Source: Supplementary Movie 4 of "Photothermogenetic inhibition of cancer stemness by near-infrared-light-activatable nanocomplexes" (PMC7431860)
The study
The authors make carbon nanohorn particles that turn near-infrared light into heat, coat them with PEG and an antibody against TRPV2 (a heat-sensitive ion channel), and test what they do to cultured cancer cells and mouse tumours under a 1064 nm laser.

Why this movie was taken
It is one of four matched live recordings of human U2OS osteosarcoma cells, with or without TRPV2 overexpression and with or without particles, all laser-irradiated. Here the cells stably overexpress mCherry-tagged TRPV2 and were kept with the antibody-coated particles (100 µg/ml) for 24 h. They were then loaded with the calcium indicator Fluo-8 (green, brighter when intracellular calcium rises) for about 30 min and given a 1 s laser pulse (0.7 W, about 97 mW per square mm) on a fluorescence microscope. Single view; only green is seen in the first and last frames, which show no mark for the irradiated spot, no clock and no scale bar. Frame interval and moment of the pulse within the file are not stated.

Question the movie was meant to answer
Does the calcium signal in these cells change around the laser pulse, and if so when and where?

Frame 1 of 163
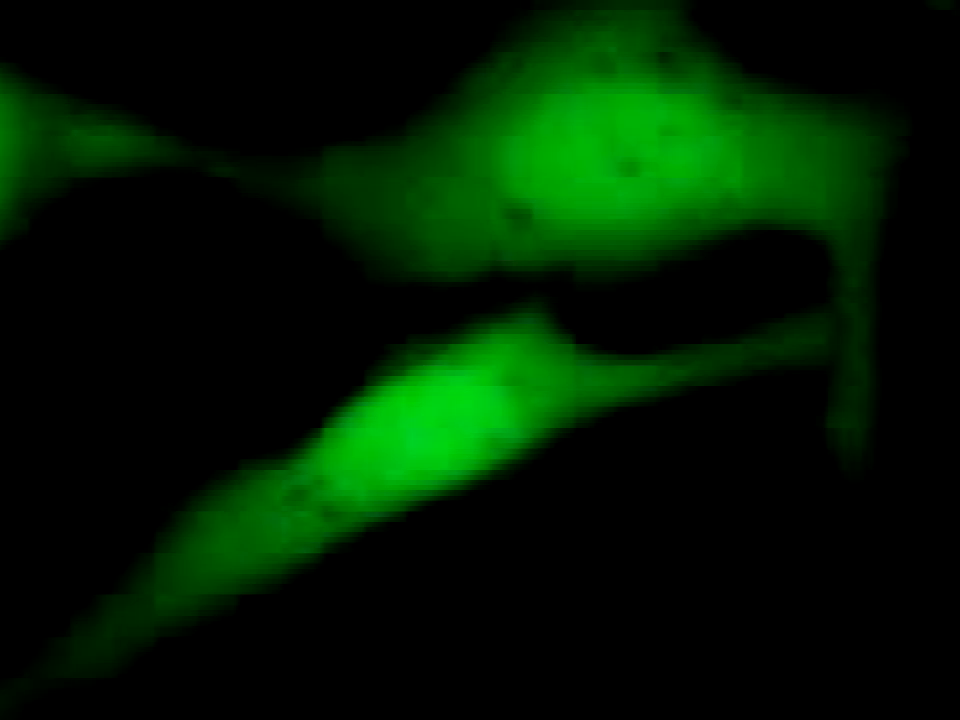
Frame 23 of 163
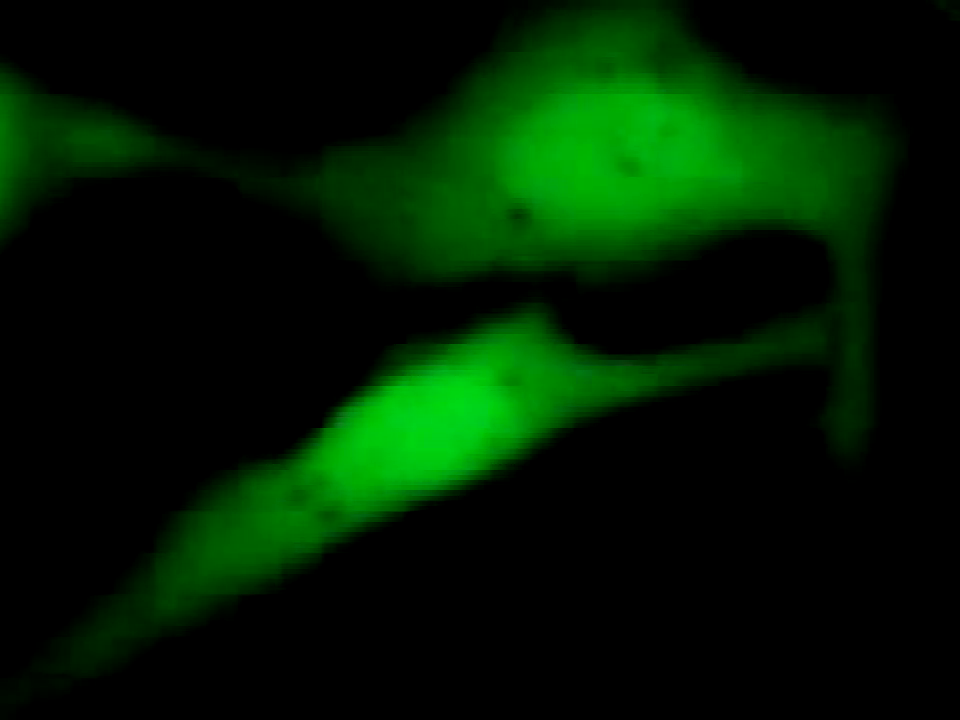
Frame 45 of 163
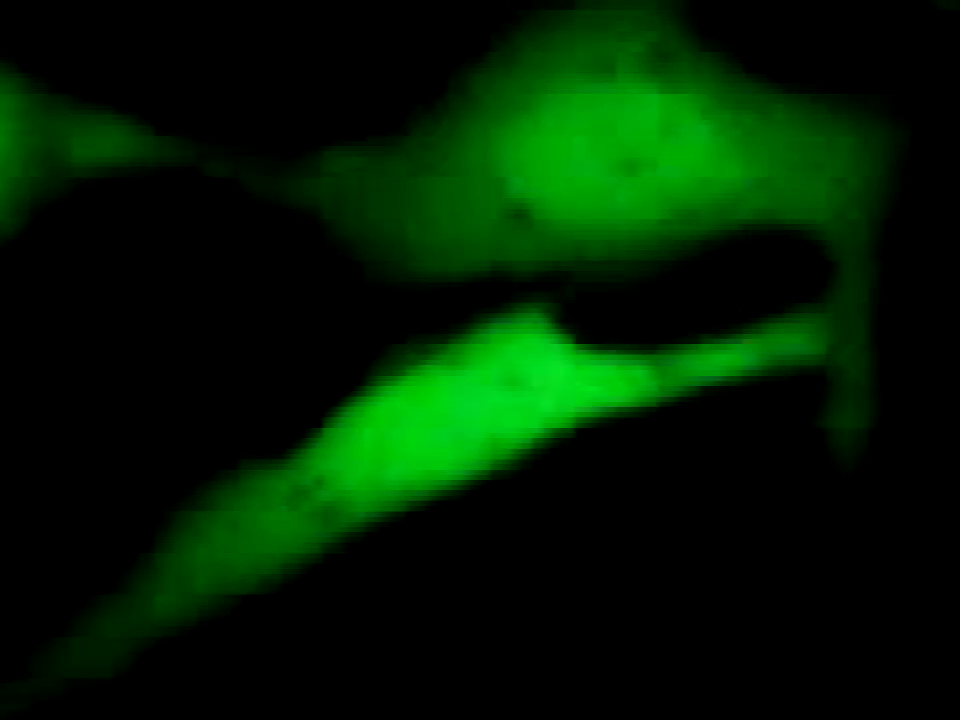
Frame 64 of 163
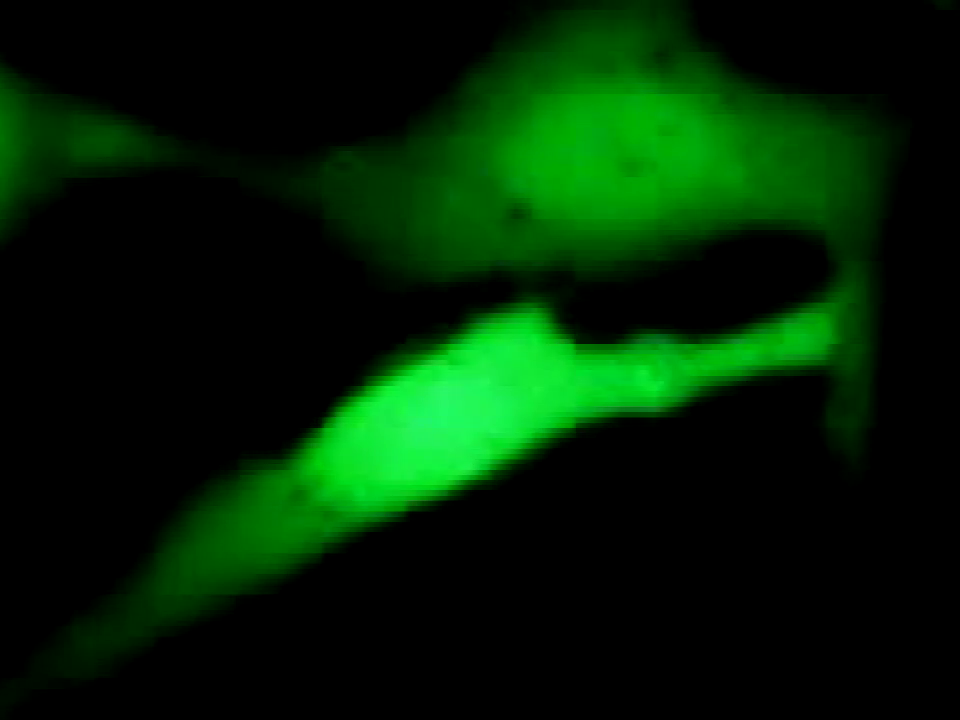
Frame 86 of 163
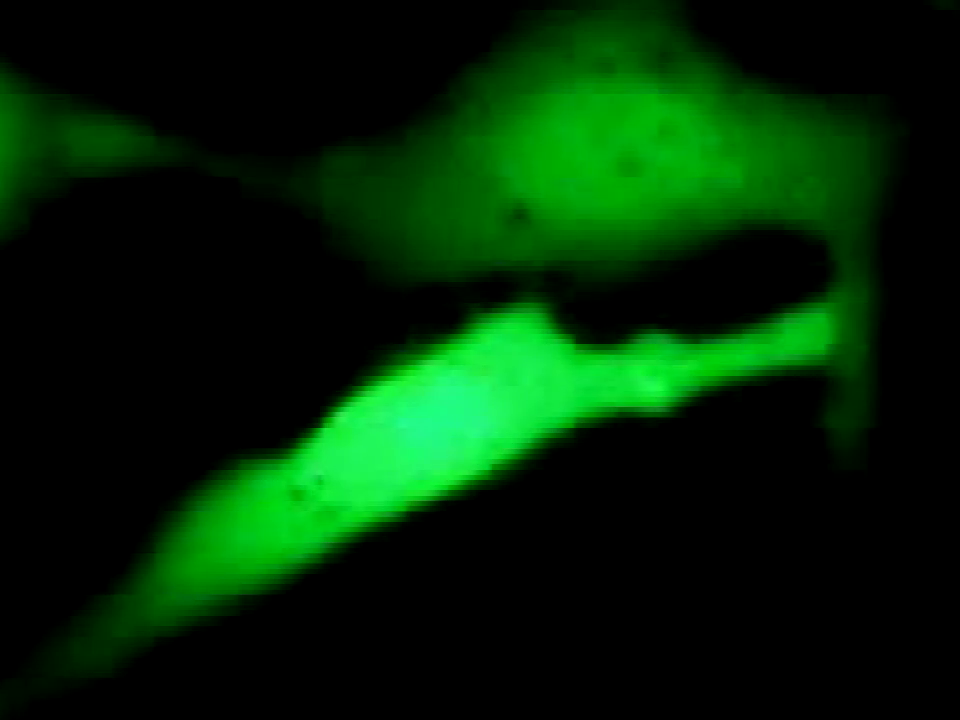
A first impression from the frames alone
A dim band at the calcium source may act as a built-in local thermometer. Seen and measured in earlier notes: the upper cell dims by about 4% for 24 frames. The starting point holds a dim band between two bright calcium-filled sides, then gains about 30% as the upper cell recovers by 4-5%. Known: warming weakens the fluorescence of related dyes. Inference: the dye reports a steep local hot spot exactly where calcium enters. Part of the 30% could instead be calcium still rising, dye displaced by a bubble, or light absorbed by particles, although fixed absorption would not vanish when the pulse ends.

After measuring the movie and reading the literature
Calcium entry point dims until laser stops
In one cell, the spot where calcium first floods in glows about a quarter less while the laser is on than just after it stops, as expected (but not proven) if that spot is much hotter than the rest of the cell.

The decisive tests, a temperature dye, a Fluo-8 calibration and a particle image, do not exist here, and the band is a single event. What follows is seen in one cell; the cause is inferred.

Calcium first rises in the lower cell's right-hand process and spreads both ways. Between the filling flanks a band stays dimmer while the laser is on. Dividing each pixel by its post-pulse value, the trough stays at x=661-663 from frame 45 to 62 and vanishes over frames 63-65, when the non-responding upper cell also recovers. The band gains 32%, against about 5% in upper-cell pixels of equal brightness; six null times give -1.5 to +0.9%. A blind scan finds the largest step at this site, 33%, while the three matched controls reach at most 9.9%. The observation is real.

Two components must be separated. A small field-wide dip occurs in 5 of 5 other movies, including cells without particles or added TRPV2. Only the local excess points to particles. It fades smoothly over several µm with no bright surround. A heated particle cluster would explain why calcium starts there, about 30 µm from the marked cross, and why the dye dims only during light. Fluo-4 loses about 1% of maximal brightness per degree.

Movie 6 shows that strong light-locked dimming happens in these cells: in 6 cells and 6 pulses, 36 of 36 dim at pulse start and 36 of 36 brighten at pulse end. The first dimming precedes the calcium rise. Supplementary Fig. 4 labels bright states ON; their timing suggests they are post-pulse. This is one field without a laser marker, and calcium truly rises during some pulses: all six cells in the first, and some in the second (up to +48%). So thermal dimming is part of the cycling, not all of it, and the first calcium rise stands.

Several results cut against a clean thermometer. The trough's depth changes during the pulse (0.46 to 0.69), the band's recovery finishes slightly later than the upper cell's, 1/r-type and Gaussian profiles fit equally, display values are compressed, and Movie 6 has no narrow band. A bubble or transient lens could contribute, since a notch and bulge appear nearby. A calcium burst on cooling fits the speed and lack of spread poorly.

The paper plots the pulse-end kink in Fig. 2d without comment; I found no report of the band. Thermal dimming of calcium dyes is known (PMC9371657), so this is a new case of a known effect: a hot spot is supported, a working thermometer is not.

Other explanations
1. Vapour bubble, displaced dye or transient thermal lens at a particle clump (about 13%, or as a contributor). For: would also vanish at pulse end; dark notch and bulge near the band in frames 60-65. Against: smooth fall-off over several µm, no bright surround. Not excluded; also heat-driven.
2. Real calcium burst on re-cooling (about 10% for most of the step). For: such bursts follow heat pulses in HeLa cells (PMC10220034); the band's last 10% lags the upper cell. Against: flat after about 3 distinct frames, does not spread, and coincides with recovery in a non-responding cell and matches the pulse-end rise of controls.
3. Calcium simply still rising (under 5%): slow slope in frames 57-63, then a jump.
4. Fixed absorption or a thin neck (under 2%): band recovers fully at pulse end.
5. Movement, focus, bleaching, repeats or compression (under 3%): shift 0.04 px or less across pulse end, nulls near zero.
6. For the 2-5% field-wide dip only: a laser effect on detector or illumination is not excluded; it would not give a local band.

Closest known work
Nearest opened: PMC9371657 (passages): focused infrared heat pulses in Fluo-4-loaded HEK cells; discusses thermal quenching and Kd shift, and attributes fast recovery of G-CEPIA1er on re-cooling to quenching. Same: calcium-indicator dimming locked to heating. Differs: water heating, RyR1, temperature mapped with a separate dye.
PMC9393153 (passages): temperature dependence of Fura-2 in cell-free medium used to time laser heating. Same principle of calcium dye as thermometer; not mapped in a cell, no particles.
PMC10220034 (read in part): diamond heater by Fluo-4 HeLa cells, calcium rise after cooling; source of rival 2.
PMC11501863 (passages): intracellular temperature maps with laser-heated gold nanorods by rhodamine B lifetime.
PMC10871046 (passages): thermal dips mixed with calcium responses under focused ultrasound.
Tseeb 2009 (1064 nm on aluminium particles, HeLa calcium): seen only as a citation and not found by search; unopened, and could be closer.
Left as new: one example where the dip is localised at the first calcium entry site in a particle-treated cell, and the timing argument about Movie 6.

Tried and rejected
Image shift (0.04 px or less at pulse end). Repeated frames (35%; edges recounted in distinct frames). Brightness-dependent display effect (matched pixels keep 32% against 5-7%). Random steps (six nulls). Defocus in Movie 6 (total light falls 22%, over 99% of pixels dim). Fixed absorption. Profile shape as proof of heat diffusion: rejected, as 1/r-type and Gaussian fits tie. First sampling axis ran off the process; replaced by averaging across it. Movie 2 has bright/dark edges from lateral shift, so interior pixels only. Movie 1 has a second dip (frames about 86-109) that I did not explain.

